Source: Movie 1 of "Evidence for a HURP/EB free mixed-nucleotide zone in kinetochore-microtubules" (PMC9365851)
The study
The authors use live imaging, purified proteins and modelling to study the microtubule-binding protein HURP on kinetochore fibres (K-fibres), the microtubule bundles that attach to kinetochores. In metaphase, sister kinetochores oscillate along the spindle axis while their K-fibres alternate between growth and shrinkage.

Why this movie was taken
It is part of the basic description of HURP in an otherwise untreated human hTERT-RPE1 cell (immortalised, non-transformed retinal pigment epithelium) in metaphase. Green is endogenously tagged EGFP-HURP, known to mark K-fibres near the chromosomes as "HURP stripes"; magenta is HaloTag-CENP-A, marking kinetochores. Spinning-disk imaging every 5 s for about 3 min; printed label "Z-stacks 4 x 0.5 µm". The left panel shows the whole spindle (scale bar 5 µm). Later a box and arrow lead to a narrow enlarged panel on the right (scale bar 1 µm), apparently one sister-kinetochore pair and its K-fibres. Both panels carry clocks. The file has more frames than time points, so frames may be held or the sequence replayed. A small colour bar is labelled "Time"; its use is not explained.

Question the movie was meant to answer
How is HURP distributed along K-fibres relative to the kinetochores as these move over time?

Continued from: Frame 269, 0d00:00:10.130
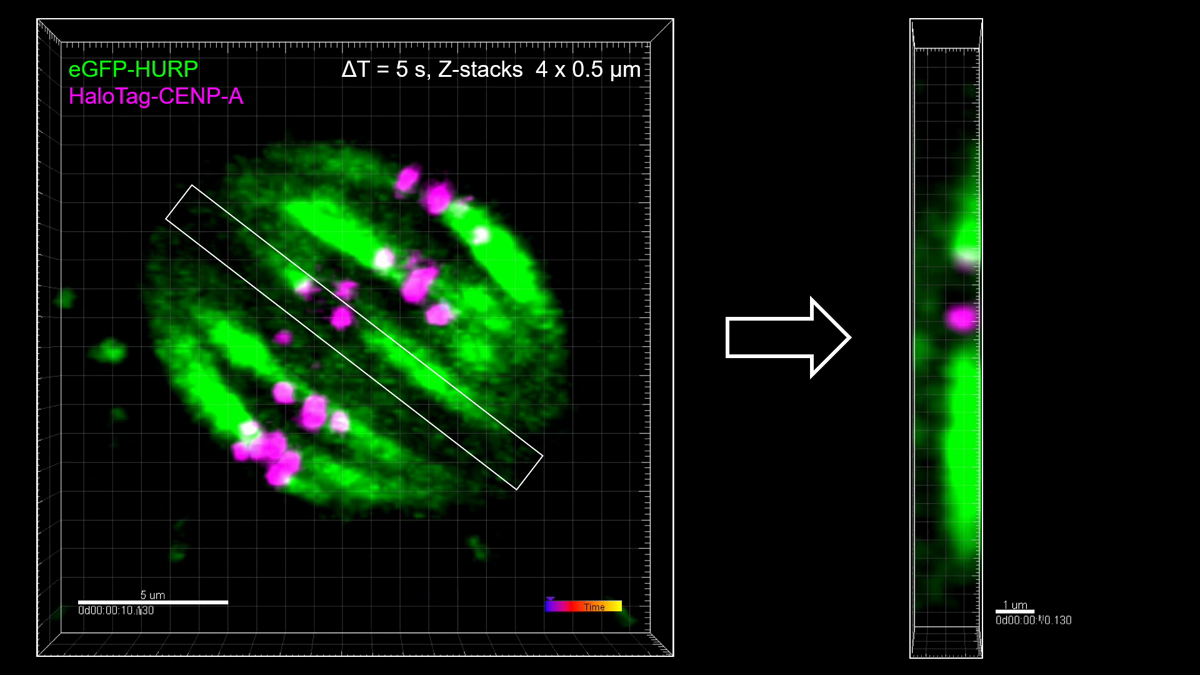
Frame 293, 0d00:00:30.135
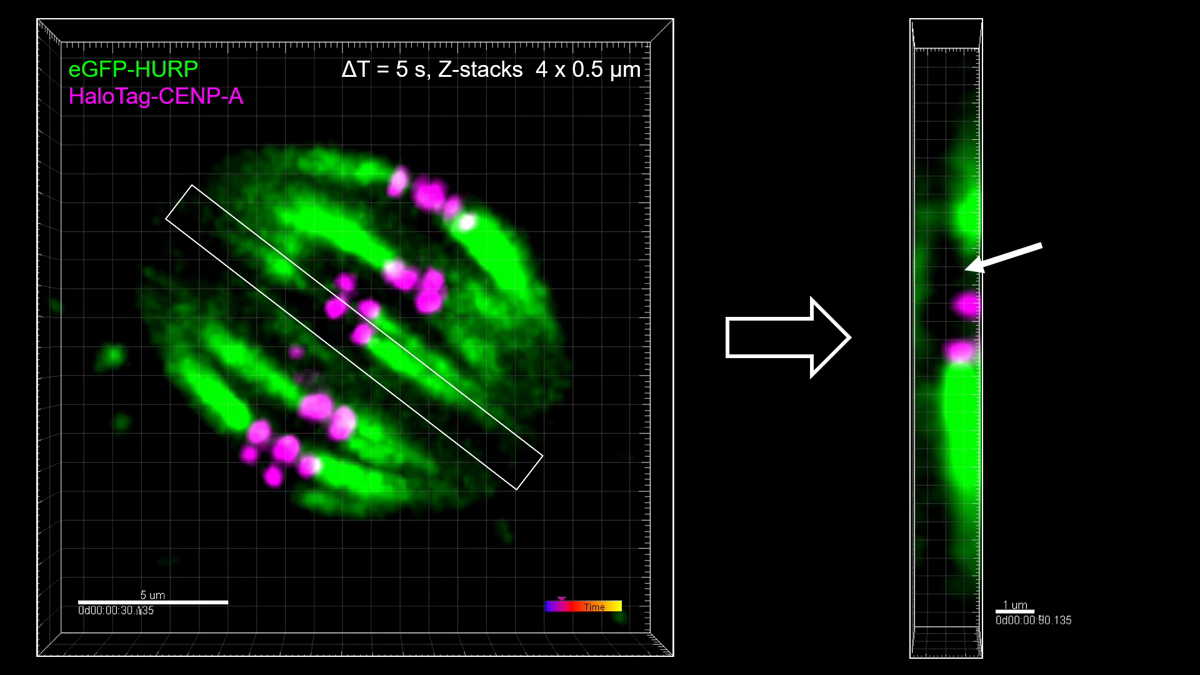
The singled-out pair reverses between 10 and 20 s, its two K-fibres exchanging growth and shrinkage, and a HURP-poor stretch forms behind the sister that now trails. The former leader backs off its stripe first, by 15 s, while its sister still creeps about 0.1 µm the old way and turns only by 20 s. The pair therefore closes from about 1.6 to 0.8 µm by 20 s, then reopens to about 1.25 µm as the new leader pulls ahead, so the two fibres do not switch together.

The newly trailing kinetochore travels about 1.2 µm, yet its stripe does not follow. Its inner end even retreats about 0.6 µm poleward, leaving a gap of roughly 1.5 µm, marked by the authors' arrow. That retreat, just under 2 µm per minute, is comparable with K-fibre flux measured in these cells, about 1.2 µm per minute on average and faster on long fibres (PMC9364240). Fresh HURP-poor lattice plus poleward flux probably explain the gap, though HURP loss or spindle movement could contribute. The leading kinetochore crosses its own gap and abuts its stripe by 30 s, mainly because the kinetochore moves, as expected if HURP-poor tip lattice depolymerises.

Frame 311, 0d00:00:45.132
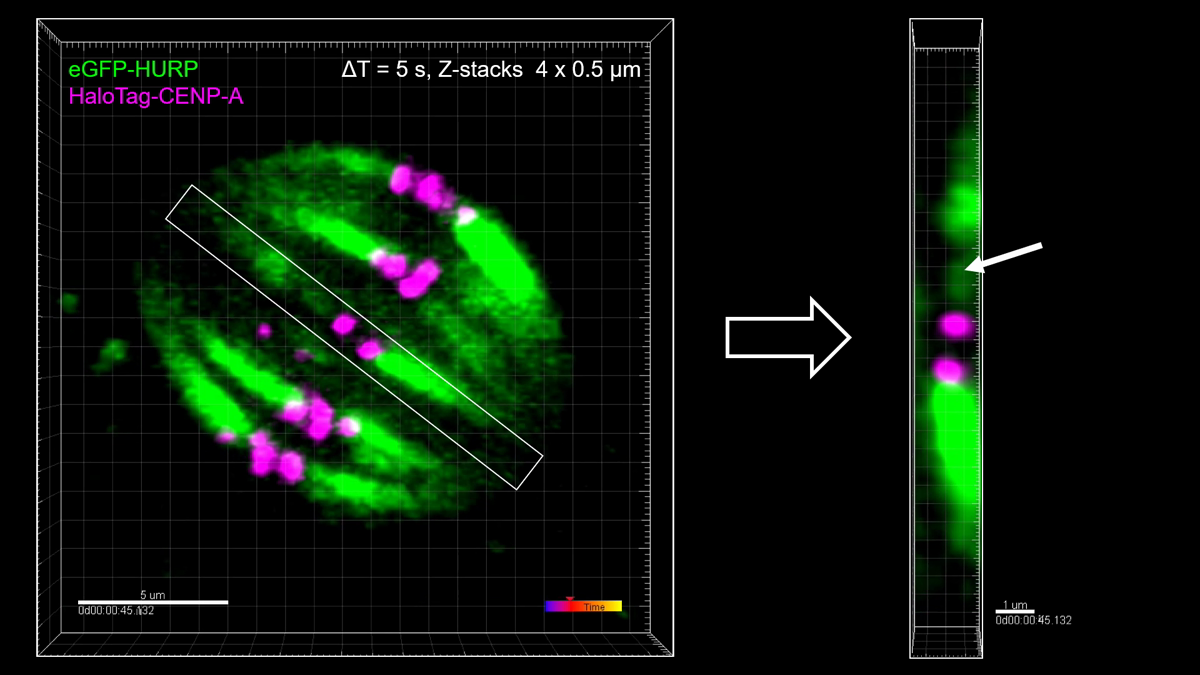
The singled-out pair keeps moving in the direction set by its reversal, then starts to turn, and HURP appears to fill in behind it. The pair advances another 0.6–0.8 µm by 40 s, reaching about 1.4 µm apart. The leading stripe's inner end retreats in step, so the fibre is probably shortening through HURP-covered lattice. At 45 s the leader has backed off about 0.25 µm and overlaps HURP less, while its sister has barely moved, so the pair closes to about 1.2 µm. This is probably the start of another reversal, though small spindle movement could contribute.

The trailing stripe's bright edge stays behind, so about 2.5 µm now separates it from its kinetochore. By 45 s dim HURP lies across much of that stretch, probably late loading on lattice built earlier. The overall background also looks grainier, so this remains tentative. A neighbouring pair beside this one leaves the slab, and its fibres may have contributed to the stripes.

At the edge opposite the strong stripe, a kinetochore that overlapped HURP moves about 0.4 µm the other way and leaves a gap, again arguing against uniform drift.

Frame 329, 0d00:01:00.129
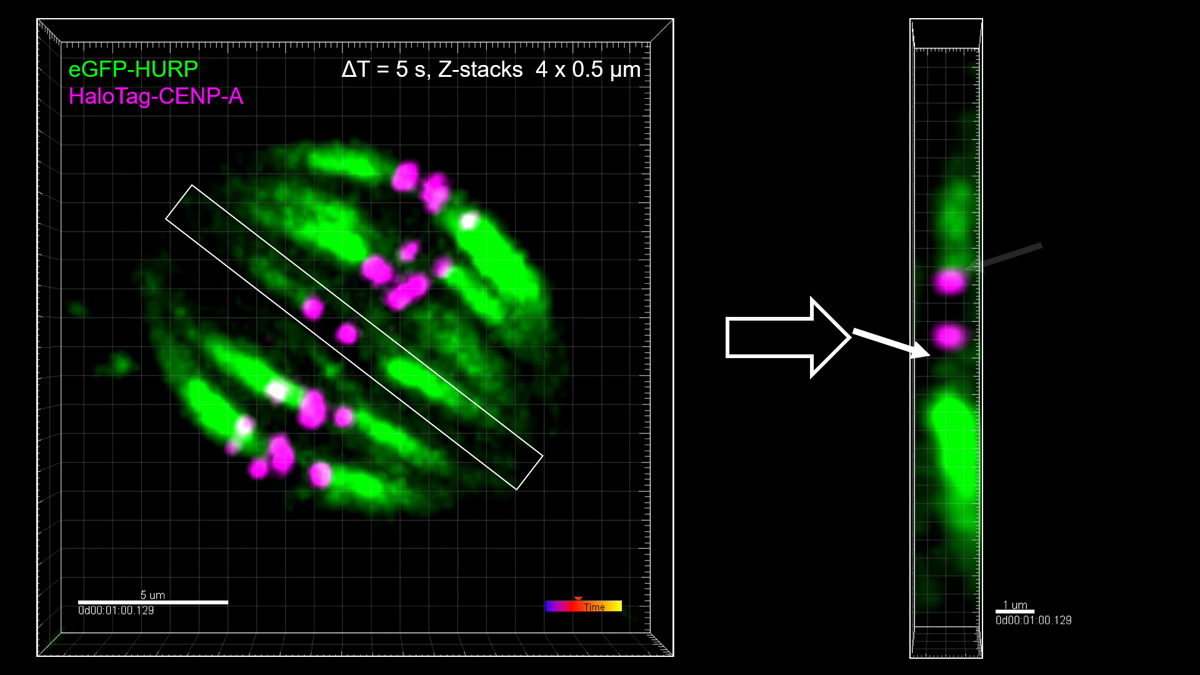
The singled-out pair completes its reversal, and the HURP-poor stretch now forms on the other sister's K-fibre. The former leader goes on backing off its stripe to 50 s, while its sister barely moves, so the pair closes from about 1.2 to 1.0 µm. Both then travel back, and the pair stretches to about 1.4 µm as the new leader pulls ahead. As before, the shrinking fibre probably switches first.

The strong stripe does not follow. Its inner end retreats slightly, leaving about 1.5 µm to the trailing kinetochore, marked by the authors' second arrow, as expected if new lattice has not yet bound HURP. The new leader abuts dim HURP where the first arrow marked a gap. This supports late loading, although that stripe dims overall.

At the edge opposite the outermost strong stripe, a kinetochore moves about 1 µm the other way and meets HURP, against uniform drift. Other CENP-A spots entered the slab.

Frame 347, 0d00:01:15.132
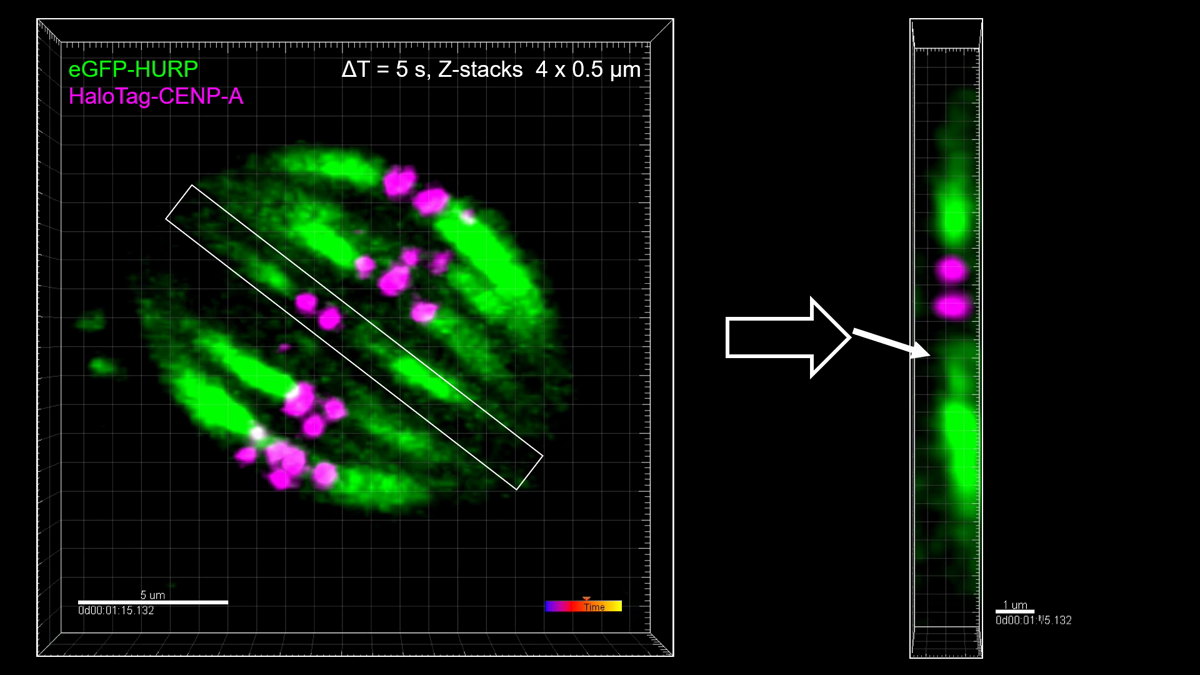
The singled-out pair carries on past its reversal until about 70 s, then its leading sister turns back first, so its K-fibres are probably about to exchange growth and shrinkage again. The leader moves about 0.6 µm poleward, staying against its HURP stripe, then backs off about 0.3 µm by 75 s and leaves a small gap. The trailing sister keeps following, so the pair closes from about 1.5 to 1.0 µm, a third case in this replay of the leader turning before its sister.

On the trailing fibre, dim HURP now occupies much of the stretch marked by the second arrow, while the bright stripe's inner edge stays nearly fixed. This suggests late loading on existing lattice rather than the whole stripe sliding after its kinetochore. Because the bright part narrows and the background is grainy, a focus change could contribute.

In both files on the side opposite the strong stripe, kinetochores that overlapped HURP move 0.5–0.8 µm the other way, to their stripes' ends. This again argues against uniform drift.

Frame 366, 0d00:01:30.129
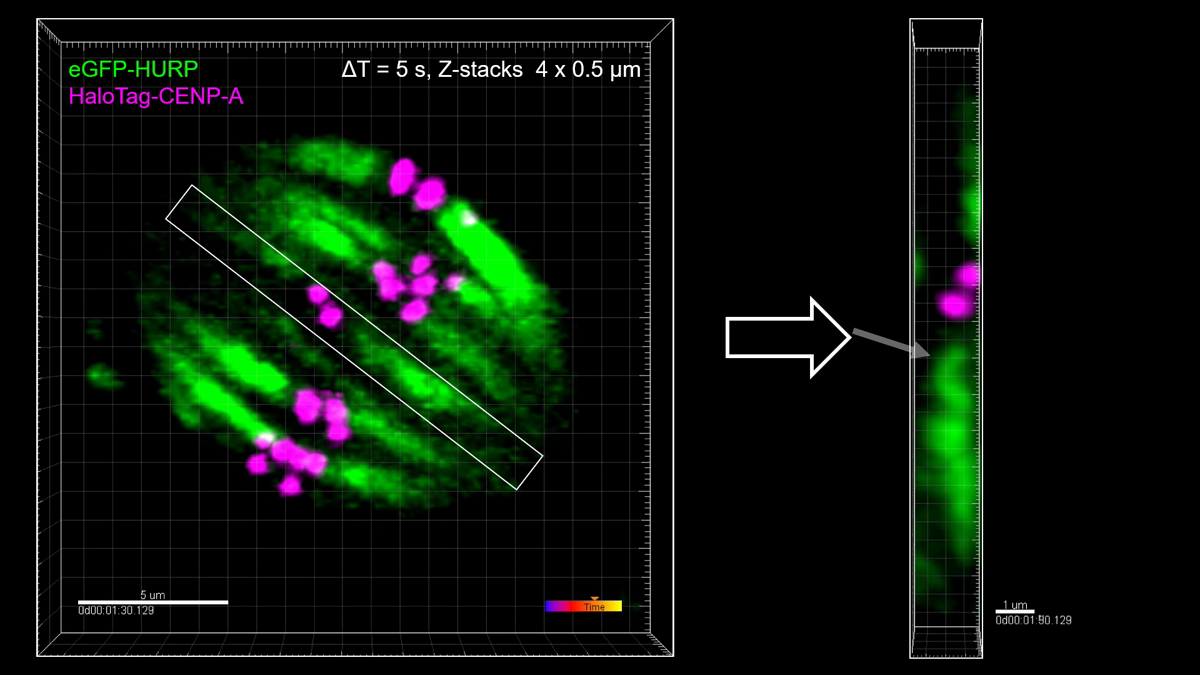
The singled-out pair stalls partway through its reversal, and HURP fills in along the fibre that had been growing. The former leader backs off only another 0.15 µm or so and shifts sideways, while its sister barely moves, so the pair tilts and sits about 0.85 µm apart. The full switch I expected has not yet happened; in the first pass the trailing sister clearly led by 100–110 s.

On that sister's fibre, HURP now runs fairly evenly to within about 1 µm of the kinetochore, and the authors' arrow to the gap fades. As growth has paused, late loading probably has time to catch up. However, the stripe's bright part dims, so defocus may flatten the profile. The other fibre's stripe slides out of the box, so the gap there is hard to judge.

In the inner file nearer the strong stripe, one kinetochore leaves its stripe by about 0.6 µm while another meets HURP on the opposite side by 85 s, as expected for trailing and leading sisters, if they are a pair.

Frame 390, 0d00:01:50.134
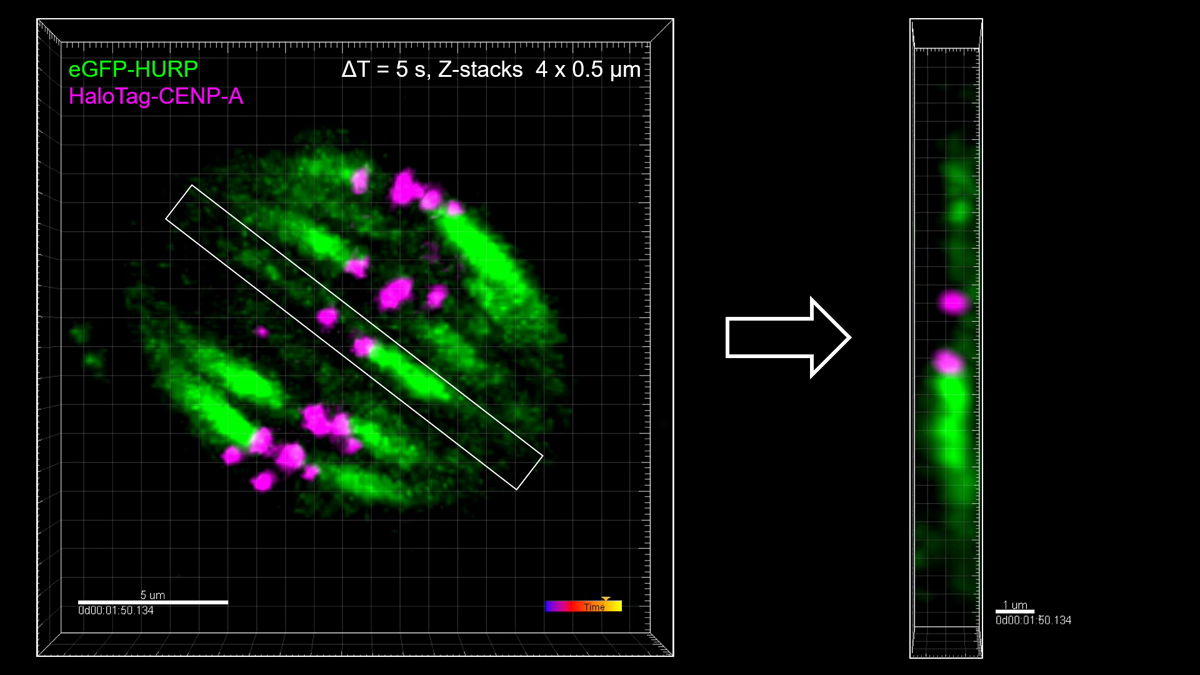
The stalled pair completes its switch, and the K-fibre that was growing now shortens back into its HURP-coated part. The new leader starts first, moving about 0.3 µm by 95 s while its sister barely stirs. Both then speed up until 105 s and slow, covering about 1.5 and 0.7 µm in all. The pair stretches from about 0.85 to 1.55 µm, as expected if the leader's fibre pulls and its sister's follows late.

The leader meets dim HURP by about 95–100 s, and the stripe's inner end then retreats with it while the stripe's body hardly moves. The fibre is therefore probably losing HURP-coated lattice at the kinetochore rather than pushing the stripe poleward. The remaining stripe looks brighter, but the grainier background hints at a focus or contrast change. The trailing sister again faces a HURP-poor stretch of over 1 µm.

In the outermost file with the strong stripe, the kinetochore inside it moves the other way, only to its inner end, so no gap has opened there yet.

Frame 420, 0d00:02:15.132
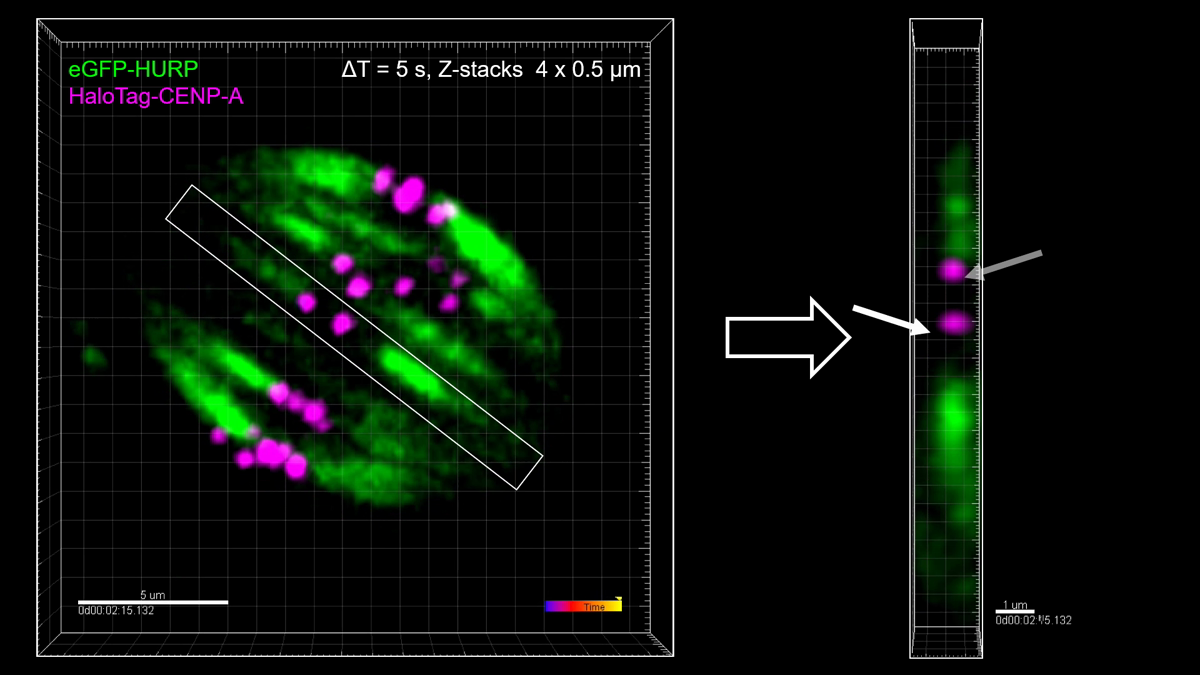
The singled-out pair reverses again, and the fibre that had been shortening now regrows with a HURP-poor end. It first creeps about 0.2 µm onward until 115 s. The former leader then backs off its stripe while its sister holds nearly still, so the pair closes from about 1.5 to 0.95 µm by 125 s. Only then does the sister pull ahead, and by 135 s the pair has stretched to about 1.4 µm, again as if the shrinking fibre switches first.

The bright stripe does not follow its kinetochore. Its inner end retreats about 0.3 µm, leaving roughly 1.5 µm, which the authors' newer arrow marks, probably new lattice plus some poleward flux. The new leader crosses the gap of about 1 µm that the earlier arrow marked and meets HURP by 135 s, as expected if HURP-poor tip lattice depolymerises, although HURP also extends closer to it, perhaps by late loading.

In the outermost file, a kinetochore moves about 0.8 µm the other way, off its faint stripe, arguing against uniform drift. The kinetochore at the strong stripe stays at its inner end, so no gap has opened there.

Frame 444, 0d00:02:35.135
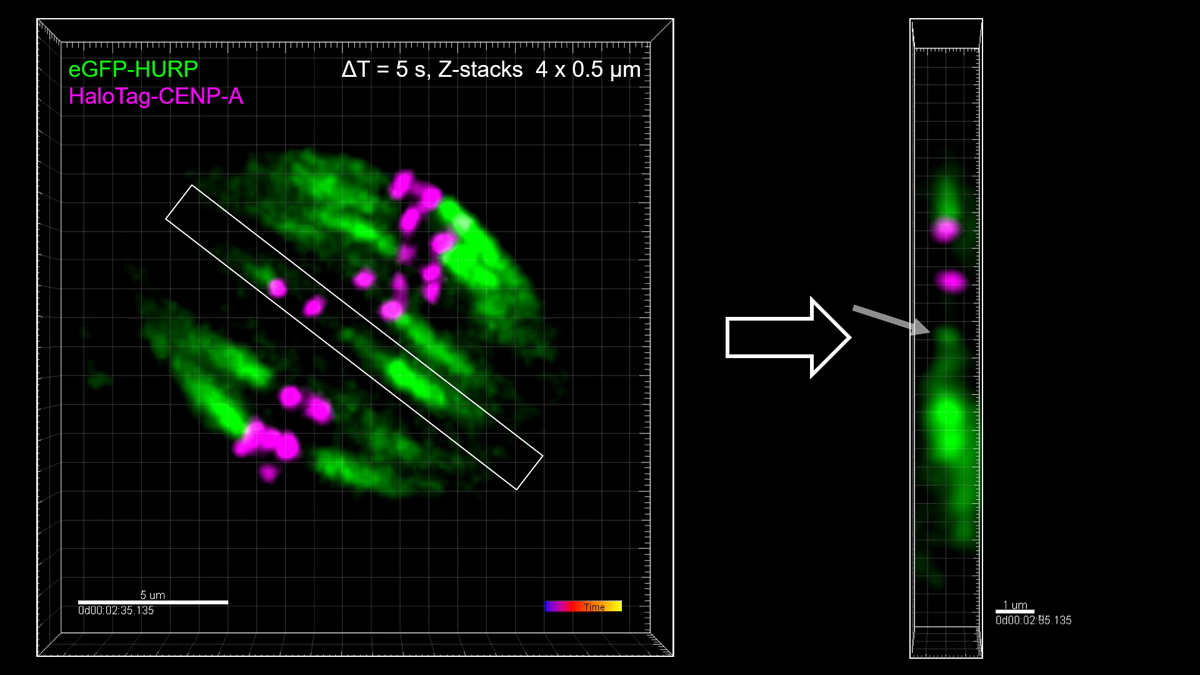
The singled-out pair continues in the direction set by its last reversal, fast then slow, and HURP begins to fill the fibre behind it. Both sisters move about 0.5 µm in the first 5 s, then only about 0.5 µm more by 155 s, keeping roughly 1.4 µm apart. The leader overlaps HURP from about 145 s and its stripe shortens, as expected if the fibre loses HURP-coated lattice at the kinetochore.

The trailing fibre's bright HURP stays behind, its inner edge now nearly 3 µm from the kinetochore. Dim HURP appears in that stretch by 150 s and reaches within about 1.2 µm by 155 s, close to where this kinetochore sat at 135 s. This supports late loading on recently built lattice, with only the newest end left poor, although focus changes may contribute.

In the neighbouring file nearer the strong stripe, a kinetochore moves about 1.3 µm the other way and meets its stripe by 150 s, arguing against uniform drift. Other CENP-A spots probably entered the slab.

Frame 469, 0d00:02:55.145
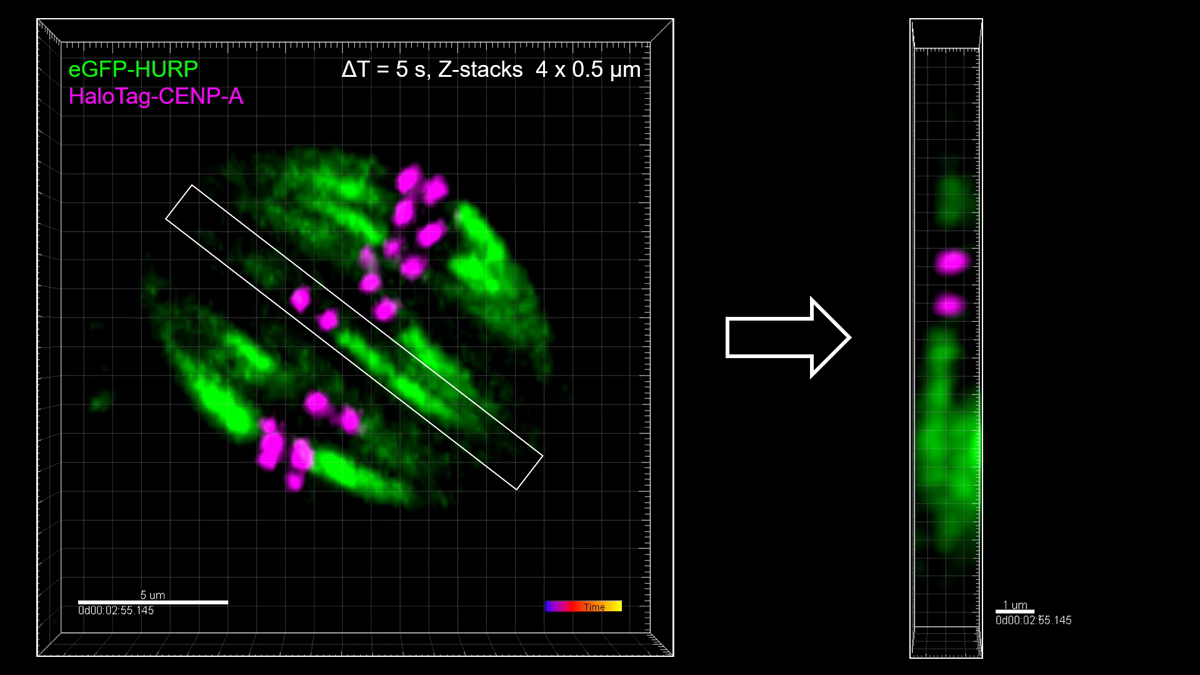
The singled-out pair reverses again, and HURP fills the fibre that had been growing before its kinetochore turns back along it. The former leader backs off its stripe first, moving about 0.4 µm by 165 s while its sister barely moves, so the pair closes from about 1.4 to 0.9 µm. Both then travel back, and by 175 s the pair has restretched to about 1.1 µm, as if the new leader's fibre is now pulling.

Ahead of that leader, the dim HURP brightens from about 165 s into an almost continuous stripe. Its inner end stays nearly fixed as the kinetochore closes to within about 0.5 µm. This supports late loading, since the stripe persists after the grainy background at 170 s clears, though a neighbouring fibre may contribute. Behind the pair, the faint stripe does not follow, leaving a gap of about 1 µm.

At the strong stripe, kinetochores move about 0.5 µm the other way and leave a gap. At the opposite edge, one meets its stripe. Those stripes shift less than the kinetochores, arguing against rotation alone.

